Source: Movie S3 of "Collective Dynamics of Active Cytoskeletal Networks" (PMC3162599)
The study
The authors mix purified actin filaments (rabbit skeletal muscle), the crosslinker fascin (recombinant human) and myosin-II motor filaments (rabbit skeletal muscle) in sealed chambers. They vary ATP or salt, and follow how individual structures in the network move. There are no cells.

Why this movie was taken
It is the high-ATP condition in a series of ATP concentrations. The opening title card gives 1 µM Alexa 555-actin, 1 µM fascin, 0.1 µM myosin and 2 mM ATP; the written caption says 1 mM ATP, so the exact concentration is uncertain. Only actin is labelled; fascin and myosin are not visible. After the card, it is a single panel of greyscale widefield fluorescence, bright where there is labelled actin. The coloured picture behind the title card is not explained there. The printed clock is in minutes and reads 119.9 min in the last frame. Scale bar 100 µm.

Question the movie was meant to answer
At high ATP, how do the actin structures move and change over time, and are the movements of separate structures related to one another?

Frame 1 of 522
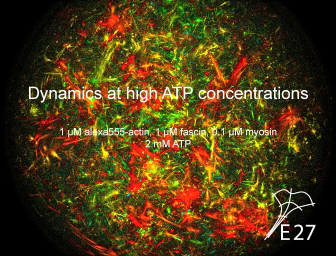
This is a cell-free contractile system, reduced to a track, a crosslinker, a motor and fuel. Fascin binds neighbouring actin filaments and, as known from other work, packs them into stiff bundles of uniform polarity; at one fascin per actin, bundling should be strong. Myosin-II assembles into bipolar filaments whose heads can pull on two filaments or bundles at once, sliding them, gathering them into larger structures or tearing crosslinks apart. ATP both powers the stroke and releases the head from actin. At millimolar ATP each skeletal muscle head stays bound only briefly, so a motor filament should slide actin quickly but hold on weakly, whereas scarce ATP makes myosin behave more like a crosslinker. The experiment asks how this balance shapes the motion, and whether separate structures move independently or are mechanically coupled through shared bundles or flow.

The network's starting state cannot be read yet, because this frame is a title card. The picture behind it contains elongated streaks, fan-like tufts and compact patches of varied size and orientation, which would fit fascin bundles gathered into clusters. Its colour coding is unexplained, though, and may combine several times, so I take no order of events or motion from it.

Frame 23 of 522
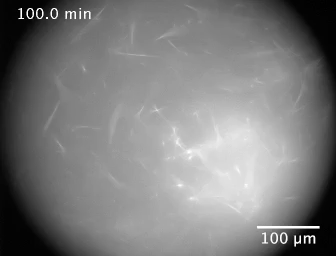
By 100 min on the clock, fascin and myosin have already sorted the actin into separate structures rather than one continuous meshwork. Slender bundles about 20-75 µm long lie in many orientations; most are probably longer than a single filament, so fascin must join staggered filaments end over end. Some bundles splay at one end or radiate from a compact star, and several dense foci are joined by strands at the edge of a hazy actin-rich mass more than 100 µm across. Myosin probably gathered bundles into these foci, though fascin bundles can also branch and meet without motors. The mass is partly out of focus, so its true density is uncertain.

The strands offer a possible route for pulling neighbouring foci together, while the bundles elsewhere look unconnected. One time point shows no motion, so coupling remains untested. The sparser actin here supports the guess that the title picture combines several times.

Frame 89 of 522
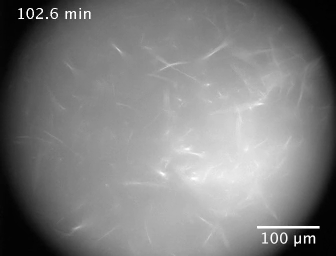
At high ATP the actin network is being rebuilt rather than steadily contracted, which fits motor filaments that pull hard but let go quickly. The chain of foci at the edge of the mass breaks early: by about 100.6 min its upper and middle foci have parted, and a new bundle about 130 µm long lies across the mass beside the gap for some 15 s before it too is lost, through rupture or by leaving focus. Two lower foci shift 30-40 µm each, and the gap between them grows from about 30 to 50 µm, so the suggested pulling together is not seen here.

The motion is uneven: a focus just above them and a bundle near the far edge barely move, so uniform drift cannot explain it, though local flow could. A slender bundle meeting a longer one at the top of the mass travels with it, about 30 µm in 50 s. Their shared movement suggests crosslinks couple them, locally rather than across the whole network. Most peripheral bundles slide, turn or fade within tens of seconds.

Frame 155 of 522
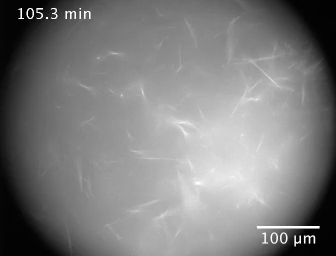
Myosin makes and breaks links between foci within seconds here. From 103.1 to 104.1 min a bundle about 110-120 µm long lies beside the left-most focus. It then comes apart: one piece swings onto the larger of two neighbouring foci at the top of the mass's inner edge, and a short rod bridges this strand, the smaller focus and the left-most focus for several seconds around 104.4 min. The left-most focus blurs as it travels about 60 µm toward the lower edge in some 30 s, and by 104.6 min it is a sharp star there; by 105.3 min only haze remains. That is near 2 µm/s, which favours motor-driven transport, though flow could add to it.

The two neighbouring foci close from about 30 to 20 µm apart, mainly because the larger moves toward the smaller, and by 105.0 min they share one branched bundle. This approach, missing from the earlier interval, follows the brief bridge and fits myosin hauling on shared actin. A focus farther down drifts only about 10 µm, roughly the opposite way, so common flow does not explain it. The crossing bundles at the upper far side exchange arms but keep one diagonal bundle nearly in place, probably held by crosslinks. Coupling therefore looks local and short-lived.

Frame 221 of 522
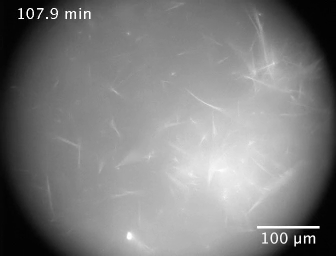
Myosin and fascin are now gathering bundles at several sites, so the actin shows local contraction alongside turnover. One arm of the branched bundle above the mass lines up with a strand lower down at 106.2 min, making a link about 165 µm long that parts again within some 10 s. The two lower arms, about 20 µm apart at 106.6 min, then merge into one tuft by 107.0 min; motors probably slid them together while fascin zipped them. The joining is incomplete: by 107.3 min a small piece has separated and the tuft opens into parallel strands. It then stretches deeper into the mass, leaving a thin bundle and a wedge by 107.9 min, so it was probably pulled inward.

At the upper far side, the tip of a bright long bundle reaches the crossing cluster at 106.3 min and stays as the cluster gains strands. The cluster's diagonal is not lost but pivots about its far end by roughly 25°, so this assembly outlasts my "short-lived" description. At the bottom edge, a very bright focus with a tail sharpens out of haze within about 7 s, too fast for compaction to be likely, so it probably entered focus. No strand visibly links these sites, so common pulling remains unproven.

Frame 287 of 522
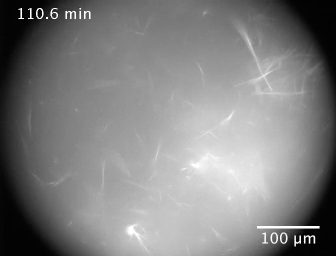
The network is splitting into long-lived crosslinked assemblies among short-lived free bundles, as expected if weakly holding motors move single bundles while many fascin bonds secure the clusters. At the upper far side, the long bundle and the lower strand rotate in the same sense by roughly 10-15°, mostly by 109.2 min. Their crossing arrangement then barely changes, probably because crosslinks stop further motor-driven sliding.

At the mass's inner edge, bundles radiate from around a bright focus at 108.8-109.2 min. They do not share one fate: the innermost settles about 10 µm into the mass and becomes part of a jagged ridge, consistent with myosin reeling it in, while the longest blurs and reappears farther out and a thin one also moves outward. Reeling in therefore explains only part of the loss. The bright bottom focus persists, and its tail resolves into splayed bundles, through recruitment or better focus.

After 109.2 min, the ridge and bottom focus both shift about 10 µm toward the far side, and a bright wedge between ridge and upper cluster shifts about 20 µm the same way, while the cluster moves little. This hints at regional coupling, by unseen actin or local flow.

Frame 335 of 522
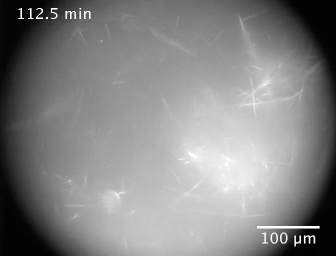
The network keeps its assemblies but remodels them, probably because brief motor grips still move and break links between fascin bundles. The bright bottom focus is transported about 70 µm between 110.6 and 112.2 min, nearly 40 µm of it in a burst of about 15 s ending at 112.1 min. It travels inward from the bottom edge, then sideways away from the mass. Its splayed tail becomes a three-armed star, then by 112.5 min a hazy disc with a curved arm; the change takes only seconds, so loss of focus is likelier than disassembly.

The ridge shifts only about 15 µm and shows separate short spikes. These unequal paths weaken my hint of regional coupling. A slender bundle does approach the ridge, its end advancing about 30 µm to meet a spike by 111.8 min, but it then fades where it lies, so loss of focus is likelier than capture.

The upper cluster's crossing first slides about 10 µm toward the mass, then comes apart within seconds at 111.0 min, and a differently placed star of bundles appears by 111.9 min, so I overstated that crosslinks had stopped its sliding: the cluster persists, but its internal links do not.

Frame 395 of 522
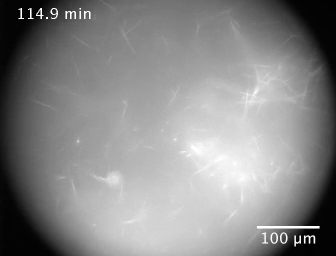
Transport in this network comes in bursts, which fits motor filaments that pull fast, release and regroup. A hazy body on the near side of the field travels about 75 µm between 112.8 and 113.1 min, near 5 µm/s, and sharpens into a tapered fan of bundles about 120 µm long. The fan creeps only slightly until 113.7 min, then moves about 100 µm in 26 s, near 4 µm/s, and leaves past the upper edge by about 114.4 min. Both rates lie below the unloaded gliding of skeletal myosin fragments at 1 mM ATP, which can exceed 9 µm/s in other work [PMC6494787]. Sharp bundles beside its path stay put, which argues against flow in their plane, though the fan lies partly at another depth.

The hazy disc survives, supporting defocus over disassembly. It retreats about 30 µm, jumps back nearly as far at 113.4-113.5 min while the fan is still, then advances nearly 30 µm during the fan's second burst and in a similar direction. The ridge stays put, so any coupling is regional and brief. A faint strand between disc and fan is a possible link, but no join is visible. The upper cluster keeps its place while its arms rearrange.

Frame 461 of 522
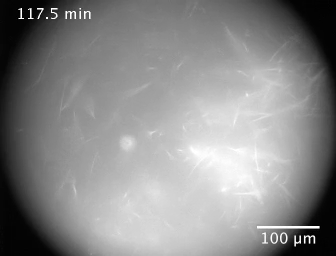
Transport is selective here, as expected if myosin pulls on a few shared bundles rather than moving the whole network. From about 115.5 to 115.9 min the ridge, the mass and the upper cluster drift the same way by about 5 µm, a brief shared movement, while a short bundle slides some 40 µm outward along the ridge. The round actin body barely moves until 115.8 min, then jumps about 40 µm toward the level of the ridge by 116.2 min, and advances only about 20 µm more by 117.5 min. The ridge tip, a small focus farther out and a slender bundle below it each shift by about 10 µm or less during the jump. That argues against broad flow, though flow at another depth remains possible.

The body sharpens to a compact ball during the jump and blurs again, so it also moves in depth; its tail is gone, and a small bundle that had touched it is left behind. Short bundles reach outward from the ridge toward it, partly joined by a rod at 117.1 min, but no strand visibly reaches the body, and it gets no closer to the ridge after the jump.

The upper cluster's bright junction spreads into separate strands, leaving a small compact focus in place, so even its long-lived core can largely come apart.

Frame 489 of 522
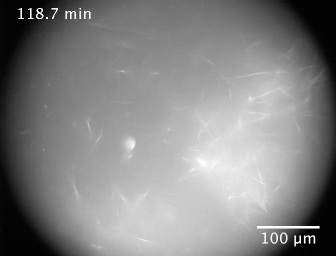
The actin assemblies show two kinds of coupling here: a small bundle is transported to the round body, and parts of the large mass move together. Between 117.5 and 118.1 min the bright bundle between body and ridge travels about 30 µm to the body's edge, while its small neighbour stays near its original place. That selectivity favours myosin pulling on shared, unresolved actin over broad flow. The bundle stays beside the body until 118.5 min, then swings around its edge in about 10 s and lies below it by 118.7 min, as if tethered to it.

The ridge's curved arms fade as it condenses to a compact focus, through reeling in or loss of focus. Mostly after 118.3 min, this focus and the mass's lower tip shift roughly 15-20 µm in a similar direction, and the near part of the upper cluster shifts by about 8 µm the same way, while the body and slender bundle near the opposite side hardly move. This supports coupling within the mass, reaching weakly to the cluster, probably through crosslinked actin, though local flow remains possible. The cluster's surviving focus gains an attached bundle, so its dispersal was not final.

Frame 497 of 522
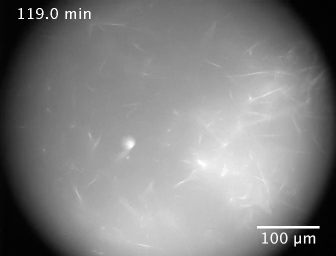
The actin assemblies mostly hold position while bundles around them rearrange, as expected if fascin keeps the larger clusters together and myosin's brief grips move weakly anchored pieces. The round body barely shifts, but the faint haze below it, already present before the small piece swung there, condenses into a tail about 25-30 µm long. The tail is therefore probably separate actin tilting toward focus, although recruitment is possible. The piece itself shortens to a speck; its earlier swing suggests that it is still attached.

At the ridge, a faint arm becomes a bright bundle about 40 µm long by 118.8 min, then stays nearly fixed; reorientation into focus is likelier than assembly this fast. A second bright spot appears deeper in the mass by 119.0 min, too late to tell whether it is a new focus.

The mass's joint shift has slowed: its main focus moves only about 5 µm and the upper cluster scarcely moves. One small outlying bundle shifts roughly 15-20 µm while its neighbour moves at most about half as far, and several upper peripheral bundles are replaced between 118.8 and 119.0 min. Coupling therefore looks intermittent and unequal.

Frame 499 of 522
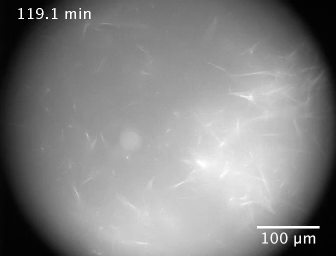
Myosin and flow can move one actin assembly in depth while its surroundings stay put. Within a few seconds the round body blurs from a compact ball about 20 µm across into a faint disc of about 35 µm, and its hazy tail fades with it. Nearby bundles and the ridge stay recognisably sharp, so independent movement in depth is likelier than disassembly or a general focus shift. The speck below the body remains sharp and in place, so the attachment I suggested for it last time now looks doubtful, or at best slack.

The upper cluster rearranges at the same time. A short diagonal strand first lengthens until it appears to meet the end of the long bundle, which then bends gently, probably under load. The bright focus below loses its single dominant bundle and shows a splayed set of arms about 35 µm long, through swinging or tilting into focus. The ridge barely moves, so these simultaneous changes do not show coupling between the distant sites.

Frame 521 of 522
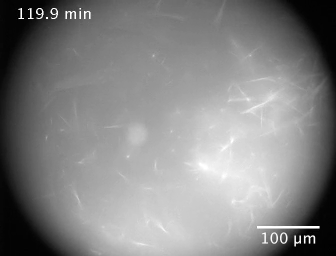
Bundles in this actin network pivot past and gather around anchors that hardly move, as expected if myosin works through brief grips while fascin keeps some junctions in place. In the upper cluster, a V-shaped pair forms beside the bright focus by 119.2 min. Its long arm then tilts by roughly 15°, its near part sweeping about 20 µm sideways across the focus at 119.5-119.7 min. A short strand stays behind on the focus, as though the arm slipped off or split there, and the short arm fades into the swept bundle; the focus stays put. Deeper in the mass, a steep bundle travels about 20-25 µm onto a nearly stationary neighbour, and they form one rod: local contraction, most simply by motors pulling on shared actin.

The defocused body drifts about 15 µm, leaving its speck behind, which argues against attachment. A slender bundle, probably swung round from nearby, now points at its edge. The long bundle's bend outlasts the strand that seemed to meet it, so my loading explanation is unsupported.

To the end, movement is fast but unequal. Neighbouring structures couple locally and intermittently, and I see no sustained network-wide coordination.

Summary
Fascin binds actin filaments into stiff bundles, and bipolar myosin motors, which at millimolar ATP should grip only briefly, pull bundles past one another. By 100 min these activities had produced separate bundles, star-like foci and a large hazy mass. Over the next 20 min the actin kept reorganizing without visibly collapsing into one aggregate. A chain of foci parted by about 100.6 min, while two other foci, briefly bridged at 104.4 min, approached and joined by 105.0 min. Two bundle arms merged between 106.6 and 107.0 min, then partly reopened, and bundles in the mass joined into a rod by 119.9 min, probably through motor sliding followed by crosslinking. Transport came in bursts: a focus moved about 70 µm between 110.6 and 112.2 min, and a fan moved about 75 µm, paused, then moved about 100 µm between 112.8 and 114.2 min. The upper cluster persisted from about 104 min despite repeated internal rearrangement. Many smaller bundles appeared or vanished within seconds to tens of seconds, through transport, remodelling or movement in depth. In the study's ATP-free movie the structures stay almost in place for 20 min, so this remodelling depends on ATP rather than stage drift.

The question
The movie largely answers this. At high ATP, actin structures move fast, unevenly and often in bursts, and they merge, separate and rearrange (frames 89, 221, 335, 395). Their movements are related mainly over short distances: directions of motion agree weakly at about 100 µm (mean cosine near 0.16) and hardly at all beyond 200 µm. Two bundles travelled together (frame 89), bridged foci approached (frame 155), and the mass's main focus and lower tip shifted together (frame 489). Wider shared movement occurs only as weak episodes of up to about 30 s, near 114.3, 115.5 and 118.4 min. Against wide coordination, the round body jumped while nearby structures barely moved (frame 461), and distant changes near the end were unconnected (frames 499, 521). The study's 0.1 mM ATP movie shows faster typical motion (median about 0.43 against 0.25 µm/s) and stronger field-wide phases, but one movie per condition cannot establish the effect of ATP. Unseen motors, loss of focus and possible flow keep causes uncertain.

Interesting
1. The upper cluster outlived its internal connections: its crossing came apart at 111.0 min and a new star appeared by 111.9 min. Crosslinks may turn over while the whole assembly is retained. I am fairly sure of the rearrangement, less of the cause. Labelled fascin with photobleaching, alongside bundle tracking in three dimensions, would test this.

2. The fan moved in two bursts at roughly 4-5 µm/s with a pause of about half a minute between them (112.8-114.2 min), while sharp bundles beside its path stayed put. This could be release of a strained attachment or engagement of many motors. I am confident of the movement, unsure of its cause. Faster imaging with labelled myosin, tracer beads to report flow, and blebbistatin would separate these.

3. A star with a tail became a round body that stayed recognizable for minutes, then blurred after 119.0 min while nearby bundles stayed sharp. It may be a compact actin-myosin aggregate moving in depth. I am fairly confident of the depth change, unsure of its composition. Confocal stacks with labelled myosin would resolve both.

